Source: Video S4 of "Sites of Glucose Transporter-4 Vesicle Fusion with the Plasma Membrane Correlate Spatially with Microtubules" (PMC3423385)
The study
The authors use live-cell fluorescence microscopy of cultured mouse 3T3-L1 adipocytes (fat cells differentiated from fibroblasts) to examine the arrangement and dynamics of microtubules near the cell surface, and how these relate to insulin-stimulated trafficking of vesicles carrying the glucose transporter GLUT4.

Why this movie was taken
It is part of the description of microtubule behaviour at the coverslip-attached surface. It is a close view of part of one adipocyte transfected with mCherry-tubulin, which labels microtubules (single channel, shown in grey, brighter meaning more signal). Imaging is by total internal reflection fluorescence (TIRF), which lights only a thin layer next to the coverslip, so deeper parts of the cell are not seen and signal also depends on depth. One panel; 1 frame per 10 s, 31 frames, printed clock (min:sec) from 00:00 to 05:00. Scale bar 2 µm. The caption does not say whether insulin was added, and no drug treatment is mentioned.

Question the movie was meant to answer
How do the shape, position and visibility of microtubules near the cell surface behave over about five minutes?

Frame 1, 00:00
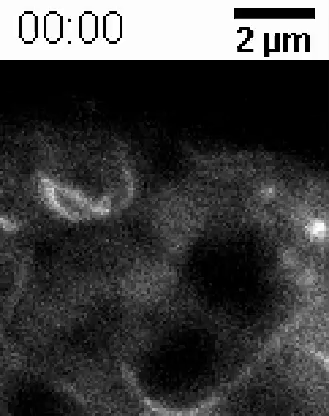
In this fat cell, microtubules assemble from tubulin dimers and switch between growth and shrinkage, while kinesin and dynein motors carry cargo along them, including GLUT4 vesicles. In adipocytes, insulin drives these vesicles to the plasma membrane so that the cell takes up glucose, which makes microtubules lying just under the membrane possible delivery tracks. The movie asks whether such microtubules hold their shape and position over five minutes, or bend, slide, change length or leave the near-membrane layer.

At the start, few microtubules lie close to the attached membrane, and those that do are strongly curved. Near the cell margin, mCherry-tubulin marks a narrow closed loop about 2 µm long, with a fainter hook curling from one end toward the edge. Its brighter stretches could be overlapping microtubules or parts closer to the coverslip. Free microtubules are stiff, so bends this tight imply force, probably from motors, cortical attachments or confinement. Deeper in the cell, another microtubule or bundle curves beneath a round tubulin-poor area. This area and its neighbour, each roughly 2 µm wide, are probably lipid droplets that exclude cytoplasm. The haze between filaments is probably unpolymerised tubulin plus out-of-focus polymer; the compact bright spot is unidentified. One frame cannot show which filaments are moving.

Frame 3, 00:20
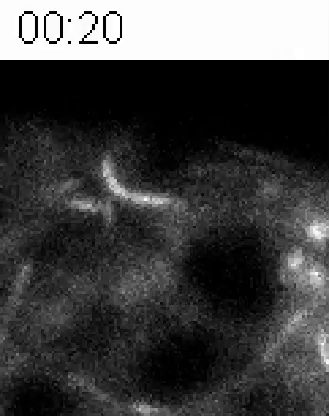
The near-membrane microtubules rearrange within seconds, too fast for the loop to have been a lasting structure. By 00:10 its two sides lie about twice as far apart, with a bright arch nearer the margin and a fading arc behind it. By 00:20 a sharply outlined curved microtubule, about 2.5 µm long, lies nearer the edge, with only short pieces left behind it. The lipid droplets stay put, so the whole cell has not shifted.

The altered curvature suggests sideways bending or sliding, probably driven by motors anchored at the cortex or on organelles. Growth alone adds subunits at the ends and would not readily re-bend existing polymer. However, 10 s between frames is long enough for one segment to leave the thin TIRF layer and another to enter, so the new curve may not be the old arch.

Beneath the lower droplet, the curved microtubule fades along its bend, leaving a short bright stretch below the droplet, while its arm rising past the droplet stays visible. The bend has probably lifted away between two parts that remain near the membrane, although loss of polymer there is possible.

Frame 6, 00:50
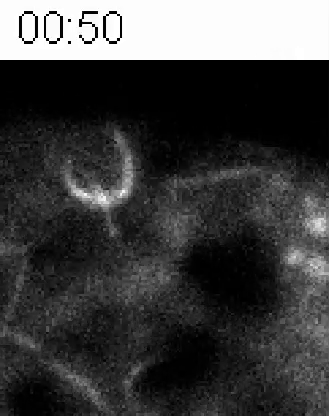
The microtubules near the margin keep buckling, now around what looks like a local anchor. By 00:30 the sharp arc has given way to a fainter one bowed the opposite way. This tightens into a hook at 00:40, then opens by 00:50 into a U about 1.5 µm wide, its arms pointing toward the margin. A short inward-pointing stub stays at its base throughout. Microtubules probably cross or are held there while motors push or pull their free parts, though swapping of segments within the TIRF layer remains possible. The brightest stretch, at the base, fits overlap there.

Elsewhere, microtubules become visible and disappear within tens of seconds. The arm that rose past the lower droplet lies straight and sharp at 00:30, with its bend under the droplet gone; it is probably the same microtubule released from that bend. It dims along much of its length by 00:40 and is gone by 00:50, which favours lifting away over shrinkage from one end alone. Meanwhile a faint filament emerges along the margin, a longer one becomes visible alongside a third, smaller tubulin-poor area deeper in the cell, probably another droplet, and a short arc hugs the lower droplet. Droplets may therefore help shape microtubule paths.

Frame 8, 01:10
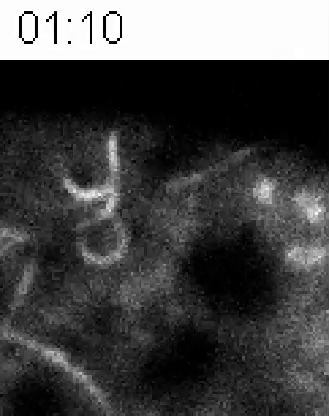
The microtubules near the margin collapse and then coil within 20 s, while their crossing point barely moves, supporting a local anchor there. By 01:00 the U has shrunk to a short bright bend with two faint arms, and the inward stub has faded. By 01:10 one arm is straight and points toward the margin, the other curves away from the junction, and a fainter, nearly closed ring about 1 µm across lies just inward.

The ring represents roughly 3 µm of polymer appearing in 10 s. That is nearly twice the mean end-growth rate of about 10 µm/min reported in LLC-PK1 epithelial cells (PMC3610906), so motor-driven sliding of a microtubule against a held point is more likely; in those cells dynein bends microtubules against such pinning points (PMC4790857). A loop dropping into the TIRF layer, perhaps around a small organelle, would look similar.

Mobility is local. The long microtubule or bundle beside the third droplet keeps its general path as it brightens, and a faint, short microtubule inward of the ring, on the side away from the neighbouring droplet, has held nearly the same line since early in the movie. The short arc on the lower droplet has gone, and the margin filament tilts slightly toward the edge.

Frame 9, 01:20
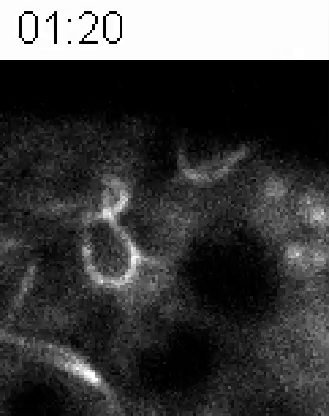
The microtubule near the margin now loops on both sides of a crossing, as if polymer were being fed through a held point. The inward ring enlarges and brightens, lengthening from about 1.2 to 1.6 µm, while the straight and curved arms vanish and a small loop takes their place. Similar total length before and after fits motor-driven sliding and buckling of existing polymer better than rapid new growth, although out-of-plane movement could mimic this. The bright crossing sits where the straight arm had met the ring, about half a micron inward of the arms' former junction, so the anchor may shift or pass to another site. The ring's enlargement makes wrapping around a small rigid organelle less likely.

A faint branch now leaves the ring toward the neighbouring droplet, probably a free end or a crossing microtubule. The margin filament also buckles, one end turning toward the edge, so bending force is not unique to the loop. The long structure curving around the third droplet keeps its course but broadens and brightens locally, suggesting converging microtubules.

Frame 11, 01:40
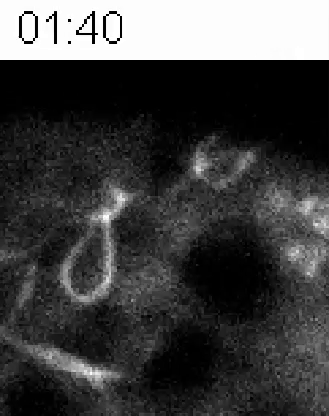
The looped microtubule is probably still passing through its held crossing, now from the outer side to the inner. At 01:30 both loops persist, and the outer one is better defined. By 01:40 the outer loop has collapsed into a short, thick bright stretch, while the inner one has lengthened from about 1.6 to 1.9 µm and swung away from the neighbouring droplet. The crossing barely moves, strengthening the case for an anchor. The inner loop is now a smooth teardrop, the shape expected of a stiff rod bent back and pinched at its base. Tilting of the outer loop out of the TIRF layer could also explain its collapse.

The margin filament kinks sharply at 01:30, then by 01:40 lies as a curled U with a faint inward tail, so a second microtubule there is buckling or crossing another.

The bundle that curved around the third droplet splays at 01:30. By 01:40 its bright end no longer bends around that droplet but runs straight toward the lower one, so even this steadier structure bends or exchanges filaments. A short rod beside the crossing, barely detectable at 01:20, sharpens at 01:30 and is gone by 01:40, probably a brief visit to the layer.

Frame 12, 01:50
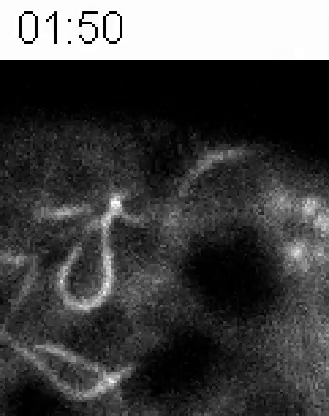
The looped microtubule keeps its bend although one arm no longer visibly reaches the crossing. Its inner curve moves only slightly, while the arm farther from the neighbouring droplet breaks off in a gap, with a faint streak between it and the crossing. The arm has probably lifted partly out of the TIRF layer. A severed or slipped end is not excluded by the lasting bend, because microtubules in other cells can take tens of seconds to relax once a pinning point lets go (PMC4790857), slowed by friction with their surroundings. The short rod beside the crossing is back where it lay at 01:30, and a faint branch appears on the other side, so several microtubules may meet there.

Between the third and lower droplets, the thick structure opens into two strands up to about 0.7 µm apart that meet at a bright point. This supports a bundle of at least two microtubules, one now bowed, probably by motors sliding it against its partner, although one folded microtubule is possible.

Near the margin, the curled U gives way to a smooth arc bowed toward the edge: a buckle relaxing, or another segment entering the layer.

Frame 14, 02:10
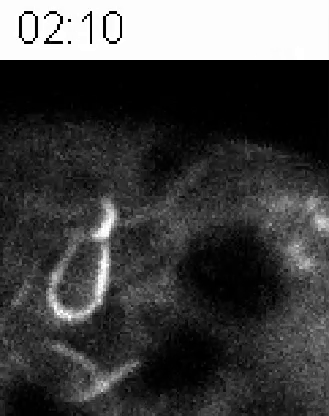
The looped microtubule keeps its bend while its two arms come together into a longer stem, so something still holds it against its own stiffness. By 02:00 its interrupted arm again reaches the crossing. By 02:10 the loop is slightly wider, its tip sits farther inward, and the point where its arms meet has slid about 0.45 µm inward since 01:50, while the outer end of the stem has hardly moved. The lasting attachment may therefore lie at the stem's outer end, with the arms zipping together inward of it. The stem is now a thick, bright rod about 0.8 µm long, suggesting microtubules pressed side by side by crosslinkers or motors, or closer to the membrane. The inner loop gains about half as much signal again by 02:10 with little added length, so it has probably also moved closer to the membrane.

The gap at 01:50 probably reflected a brief lift out of the TIRF layer, not an end slipping free; that arm's upper part is still dim, as expected if it lies deeper.

Between the third and lower droplets, the bowed strands close together by 02:00. By 02:10 one has largely disappeared and a straight filament crosses the other's end at a steep angle, favouring separate microtubules over one folded filament.

The margin arc fades to a short piece, then a faint straight filament runs inward from the edge: probably another microtubule entering the layer, though a straightened arc is possible.

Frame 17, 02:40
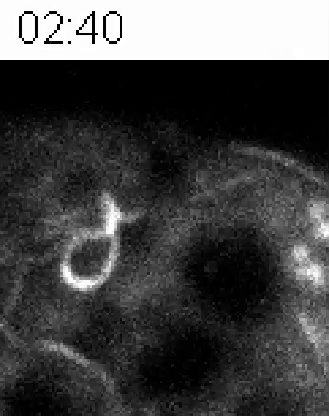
The looped microtubule is pulled tight at its crossing after lengthening slightly. It extends from about 1.9 to 2.1 µm by 02:30, then shortens to a rounder loop of about 1.3 µm by 02:40, while the crossing barely moves. Tightening the bend stores more elastic energy, so passive relaxation should widen the loop; motors probably hauled an arm back through the crossing, at roughly 0.1 µm/s. The stem broadens and gains nearly as much tubulin signal as the loop loses, as expected if polymer were gathering there. End shrinkage alone would not tighten a loop, though tilting of its arms out of the TIRF layer could contribute. The faint side branch beside the stem, first seen at 01:50, remains, and may be a crossing microtubule or a free end.

Between the third and lower droplets, the steep crossing filament disappears by 02:30. A new one briefly runs alongside its partner, and by 02:40 a single filament arcs over the third droplet. At 02:30 two more microtubules become visible and then stay: a long one that follows the cell's edge, suggesting that the cortex guides it, and a fainter straight one between the margin and the neighbouring droplet.

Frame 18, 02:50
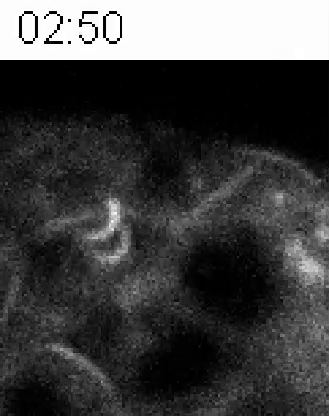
The held microtubule loop keeps tightening but now loses its continuous outline and a large part of its near-membrane polymer. Its tip retracts about 0.6 µm toward the crossing in 10 s. This leaves a hook about 0.8 µm across with a gap on the side away from the neighbouring droplet, while the stem now curves smoothly into a short inner arm. Loop and stem together lose more than 40% of their tubulin signal, while the haze nearby stays the same, so this is a local loss and not a change of focus. Continued motor-driven hauling fits the retraction, but the stem dims too, so the missing polymer has not gathered there; it has probably lifted out of the TIRF layer or depolymerised after a break. Microtubules in other cells and in gliding assays break at bends of about 0.6 µm radius (PMC9719553), and this hook is tighter, but a brief lift, as suspected at 01:50, would look the same. A faint rod beside the crossing may be an arm drawn out of the loop, or the separate microtubule seen there at 01:30 and 01:50.

Between the margin and the neighbouring droplet, the straight microtubule is now clearly outlined and about 2 µm long, more probably settling closer to the membrane than growing. The arc over the third droplet barely moves, consistent with the droplet supporting it.

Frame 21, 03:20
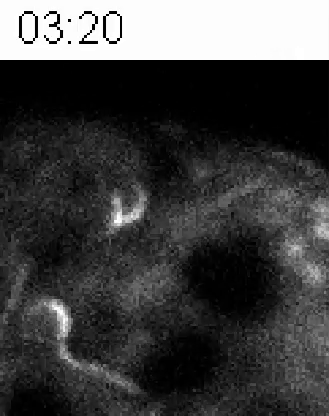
The looped microtubule disappears from the inner side of its crossing, and what remains near the membrane gathers at the stem. By 03:00 the inner hook has gone and the stem is one bright arc. Their combined signal stays about the same as at 02:50, so the last of the hook was probably drawn into the stem; but the large share that vanished between 02:40 and 02:50 does not return, so much of the loop has left the layer or been lost and did not pass through the held point. By 03:10 the arc collapses into a thick short rod with a faint branch, then by 03:20 opens into two arms pointing toward the margin, about 0.7 µm apart. Their vertex lies close to the old crossing, so the anchor persists.

Near the third droplet, a second microtubule buckles. By 03:10 it is longer and kinked; by 03:20 its kink is a tight hook displaced about 0.5 µm toward the margin, while its visible deep end shortens. That pattern suggests motors sliding it lengthwise against a blocked end, although the deep end may have left the TIRF layer. The droplet therefore no longer sets its path.

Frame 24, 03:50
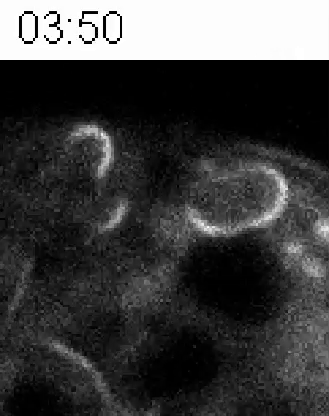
The near-membrane microtubules release one bend and form another, so buckling here is reversible. Beside the third droplet, the hooked microtubule loses its hook by 03:30 and is almost straight by 03:40, as a stiff rod should be when the load is removed, although the hook may partly have left the TIRF layer. By 03:50 it bows around the droplet again, so the droplet may once more guide it.

A much larger curve forms between the margin and the neighbouring droplet. A short arc at the droplet's edge at 03:40 becomes, by 03:50, an open loop a little over 2 µm wide, its base still following that edge. Nearly 4 µm of extra polymer in 10 s is more than twice the mean end-growth rate reported in LLC-PK1 cells (PMC3610906); motor-driven sliding or descent into the layer is more likely.

At the old anchor, the two arms open out, leaving a short rod by 03:40. A hook nearer the margin at 03:50 points back toward it, perhaps the same microtubule arching out of the layer between them.

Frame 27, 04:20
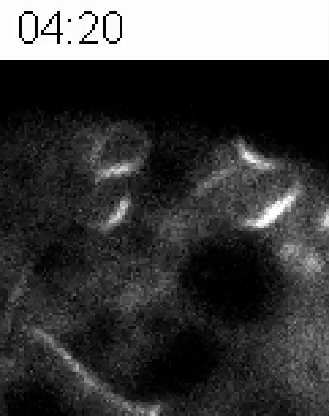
The large microtubule loop comes apart within 20 s, while its inner part stays beside the neighbouring droplet and brightens. By 04:00 only a bright C remains on the side nearest the cell edge. By 04:10 this has become a thick, gently bent rod about 1.5 µm long, which then turns slightly steeper. Straightening suggests that the bending load is released. The C gives about as much total signal as the whole loop did, so much of its polymer has probably gathered side by side or pressed closer to the membrane, though some of the missing arms may have left the TIRF layer. A short bright curve at the margin by 04:20, meeting a fainter streak near the loop's former outer side, could be another part of this microtubule or a second one.

At the old anchor, the short rod barely moves, supporting lasting attachment there. Just outside it, the hook changes every frame and ends as a faint ring about 1 µm across with a bright base.

The microtubule by the third droplet straightens by 04:00, then bows gently the opposite way, so the droplet's guidance at 03:50 was brief.

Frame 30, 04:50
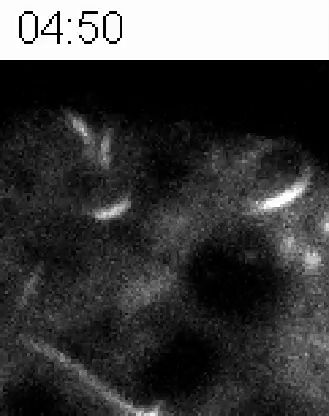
The near-membrane microtubules turn and bend again, so the straightening at 04:20 was only a pause. Beside the neighbouring droplet, the thick rod first loses about 0.4 µm of visible length, mostly at its end nearer the cell edge. By 04:40 it has lengthened, swung to a shallower angle and moved off the droplet's rim; by 04:50 it is a smooth arc curving toward the margin. Motor-driven sliding or pushing, with one end tilting briefly out of the TIRF layer, explains this better than shrinkage and regrowth alone. The separate margin curve vanishes abruptly between 04:30 and 04:40, probably by lifting away.

At the old anchor, the short rod pivots around its end nearer that droplet and curves, so the attachment probably holds one point rather than the whole rod. Just outside it, the ring opens into two arms, one fading and returning as a narrow V.

The microtubule by the third droplet flexes slightly, then straightens, its bright deep end staying put.

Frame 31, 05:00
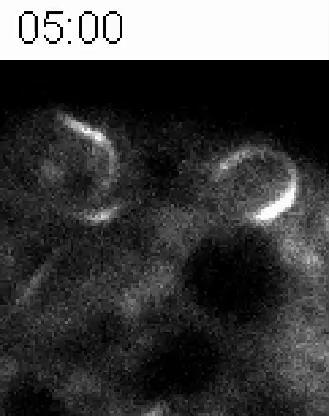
The near-membrane microtubules are still re-bending as the movie ends. Beside the neighbouring droplet, the smooth arc now continues into an open loop almost 2 µm wide, much like the one at 03:50, while its thick, bright base stays near the droplet. The base probably remains held while motors push or pull the rest. Faint streaks already lay near the loop's far side at 04:50, so part of it probably moved closer to the membrane instead of growing there.

Outside the old anchor, the two arms join into one continuous arc whose inner end points toward the anchored rod. This strengthens the case that both belong to one microtubule, with the gap outside the TIRF layer.

The roughly 3 µm microtubule by the third droplet disappears except for a trace at its deep end. Lifting away is possible, but rapid shrinkage toward that end could also do this: it needs about 20 µm/min, fast but within the spread of rates reported in LLC-PK1 cells (PMC3610906).

Over five minutes, most of these microtubules hold neither shape nor visibility, although some contact points persist. The clear exception is the faint, short microtubule inward of the old anchor, which is still near its original line. Whether any of this affects GLUT4 delivery is not shown.

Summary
In this adipocyte, most microtubules near the attached membrane behave as stiff rods that are repeatedly forced into bends, probably by motors pushing or pulling polymer held at local contacts. A narrow loop near the margin at 00:00 rearranged within 20 s. By 01:20 mCherry-tubulin outlined loops on both sides of a bright crossing, and at 02:10 a teardrop loop with a thick stem. The loop tightened from 02:30, lost more than 40% of its near-membrane signal between 02:40 and 02:50, and had vanished by 03:00; outward-pointing arms occupied the crossing by 03:20. A second, larger loop formed beside a probable lipid droplet at 03:50, opened into a rod by 04:10, and a similar loop was present at 05:00. By the third droplet, microtubules gathered, separated, hooked and straightened, then largely disappeared at 05:00. One faint, short microtubule inward of the first loop kept nearly the same line throughout. The droplets stayed nearly fixed, so the whole cell did not shift. Sliding explains many 10 s changes better than growth alone, but vertical movement and filament exchange remain possible.

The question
Most near-membrane microtubules keep neither shape nor visibility over five minutes; position is kept by one short filament and, partly, at a few contact sites. Curves form, tighten and open within 10–30 s, as shown at 00:20, 01:20, 02:10, 02:40–03:20 and 03:50–05:00. Filaments also appear and disappear abruptly, including near the third droplet at 05:00. Microtubule segments persist near the old crossing, within about half a micron. The movie answers clearly that visible shape changes, but only partly why visibility changes: TIRF cannot separate lifting from depolymerisation, and 10 s gaps prevent certain tracking of individual filaments. A companion three-dimensional reconstruction shows one microtubule changing relative depth along its length, so lifting is realistic. In another companion movie, curved microtubules keep changing shape after low-dose nocodazole thins the array, which fits forces other than polymerisation. This movie covers one region of one cell, of unknown insulin state, without GLUT4.

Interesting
First, one small site repeatedly carries a crossing or rod from about 00:50 to 05:00. It could be a cortical anchor holding microtubules while motors slide them. In LLC-PK1 cells, dynein bends microtubules against pinning points that usually last under a minute (PMC4790857), so this site would be unusually lasting, or repeatedly reused. Confidence is moderate. Two-colour TIRF with dynein or cortical linkers such as CLASP and LL5β (PMC4995097), plus dynein inhibition or linker knockdown, would test this.

Second, similar loops about 2 µm wide occur beside the same droplet at 03:50 and 05:00. A held microtubule may buckle repeatedly under motor force, perhaps confined by the cell edge. Recurrence is clear, but identity and cause are uncertain. Faster imaging with EB1 to mark growing ends, photobleached marks on the polymer to reveal sliding, and multi-angle TIRF for depth would separate growth, sliding and lifting.

Third, microtubules sometimes curve along droplet rims, then leave them. Droplets may act as temporary obstacles or attachment sites. Confidence is low. Droplet staining, and comparing curvature after reducing droplets, would help.

